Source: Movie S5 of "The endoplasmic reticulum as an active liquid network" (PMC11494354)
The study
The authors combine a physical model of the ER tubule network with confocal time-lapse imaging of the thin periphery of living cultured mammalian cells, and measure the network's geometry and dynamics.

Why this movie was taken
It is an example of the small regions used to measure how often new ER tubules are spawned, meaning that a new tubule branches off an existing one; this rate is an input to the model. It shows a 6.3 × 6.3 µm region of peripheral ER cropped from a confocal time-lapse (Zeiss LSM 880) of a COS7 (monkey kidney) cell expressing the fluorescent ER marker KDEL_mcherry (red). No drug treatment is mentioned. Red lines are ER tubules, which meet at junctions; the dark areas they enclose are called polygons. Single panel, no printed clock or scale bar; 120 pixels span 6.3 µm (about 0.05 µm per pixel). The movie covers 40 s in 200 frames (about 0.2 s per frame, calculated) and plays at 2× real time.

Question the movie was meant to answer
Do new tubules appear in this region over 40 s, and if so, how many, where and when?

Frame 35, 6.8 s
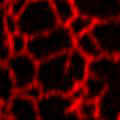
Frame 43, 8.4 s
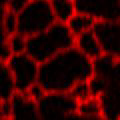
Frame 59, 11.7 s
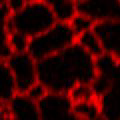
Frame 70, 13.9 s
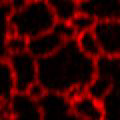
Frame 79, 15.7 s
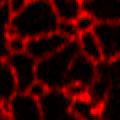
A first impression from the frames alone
Three emergences come from nearly the same place in nearly the same direction, at about 7-8 s intervals. Seen: branches start near 6.2, 14.3 and 21.0 s at neighbouring sites and all head toward the lower wall beside the crowded lower right. Elsewhere only a probable link and a late spur appear. Inference: repeated attempts along one microtubule, or one persistent pulling site, could make spawning clustered rather than uniform along tubules. Three events cannot establish periodicity, and the large polygon gives the clearest view of a free branch.

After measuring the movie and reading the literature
Three new ER tubes along nearly one path
In one open space of one cell's ER network, three thin membrane tubes grew out from nearly the same spot along nearly the same line within 15 seconds, the first two pulling back and the third connecting; whether a hidden track guides them was not tested.

What cannot be tested comes first: no microtubule, motor or organelle is labelled and there is no inhibitor, so the cause of these events is inference. One test also came out against the stronger reading: shuffling event times in Movie S1 gives as many repeat pairs (10.3) as observed (10), so nothing shows that one attempt prompts the next.

The observation itself holds, 3 of 3. Thin tubules leave the upper right corner of the central polygon at 6.2, 14.3 and 21.1 s and head for the crowded lower wall. The first two withdraw, the second after nearly crossing; the third connects and stays. The polygon is empty between attempts and a kymograph shows three separate wedges. Drift, saturation and repeated frames do not explain it. A whole-region detector returned these three and one event at the image edge, but it is incomplete.

The bases spread over 0.58 um as the parent corner moves, yet the second and third tubules have median lines about 0.03 um apart, with frame scatter up to 0.2 um. The first is about 0.2 um to the side and steeper. Paths come together away from the base, as expected from a fixed guide beneath a moving network. A late spur from the opposite end rises near that line, but peels off the third tubule, so it is only suggestive.

Other facts weaken this. The polygon is large and clear, its corner limits direction, and the site was chosen after the fact. The paper's mean rate predicts about 18 events here (range 4-35), so three in one polygon is ordinary. In S1, 177 events gave 10 same-line pairs against 1.7 after local jitter (95% 0-4, maximum 7), but only about 5 of 10 survive unblinded inspection, and the null was not inspected. That leaves a small, uncertain excess of reused places in one further recording.

The source paper already reports that 73 of 200 tracked tips failed to fuse, more often across wide gaps (Fig 6). It models spawning as uniform and Poisson, and its Discussion allows heterogeneity. I found no repeat-site analysis. Membrane tubes that retract and extend again on one microtubule are known in vitro (PMC7090928); two classic ER-sliding papers could not be checked.

Conclusion: a real example of three successive extensions along nearly one line. A persistent track is the single likeliest cause, about even odds; corner geometry is a live rival. Labelled microtubules, or a pair-distance test on the authors' 200 tracked tips, would decide.

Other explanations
(1) Corner geometry without a guide, about 30%: the bases stay at or near the upper corner of a large open polygon and move with it; a corner leaves few directions of growth. For: all three bases are within 0.58 um of each other at that corner. Against: E2 and E3 medians coincide more tightly than their bases. In S1, pairs with centres closer than 0.6 um are mostly within 30 degrees (14 of 23) and rarely opposite (3 of 23); polygon elongation alone would not do this, but a persisting stub would, and several pairs are such stubs. Not tested: emergence rate at corners against mid-edges. (2) Uniform random spawning plus visibility, about 15%: the paper's mean of 8.5e-3 per um per s and my 54 um skeleton predict about 18 events in 40 s (4-35 over the 19-cell range), so three in a large polygon is unremarkable. I did not compute a polygon-corrected probability for this site. (3) One organelle or dynamic microtubule tip pulling repeatedly, about 5%: no label separates it from a stable microtubule. (4) Artefact: rejected; tips advance progressively while neighbours stay bright.

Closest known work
Nearest opened: PMC11494354 (source): same extensions and retractions, modelled as uniform and independent; no repeat-site test found. PMC7090928 (passages opened): reconstituted membrane tubes with kinesin-1, occasionally retracting and extending again at a growing microtubule end; the guide is visible but it is in vitro. PMC8355327 (passages opened): established ER tubules; rapid extensions mentioned, not its focus. PMC8732269 (search abstract only): ER proteins prefer differently modified microtubules. Friedman 2010 and Wozniak 2009, classic ER-sliding work, could not be opened with the ids I tried, so they may already show repeated sliding on one microtubule. What is left as new: one cellular example of three successive extensions along nearly one line, plus about 5 candidate repeats in S1.

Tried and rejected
Periodicity: only three events. Memory of the last attempt: time permutation in S1 gave 10.3 pairs against 10 observed. All 10 S1 pairs as repeats: rejected after viewing; p27, p161 and p25 are persisting tubules, p9 is incompletely retracted, p18 is doubtful; p12, p16, p28, p100 and p143 look acceptable. Regrowth along the old right-hand wall (frames 1-20): at y=63-72 that wall lay at x about 73-83 and moved right, so the new paths lie to its left. Late spur as a clear fourth event: left as suggestive. Not run: blinded scoring, a null inspected in the same way, corner versus mid-edge rates, polygon-corrected probability.

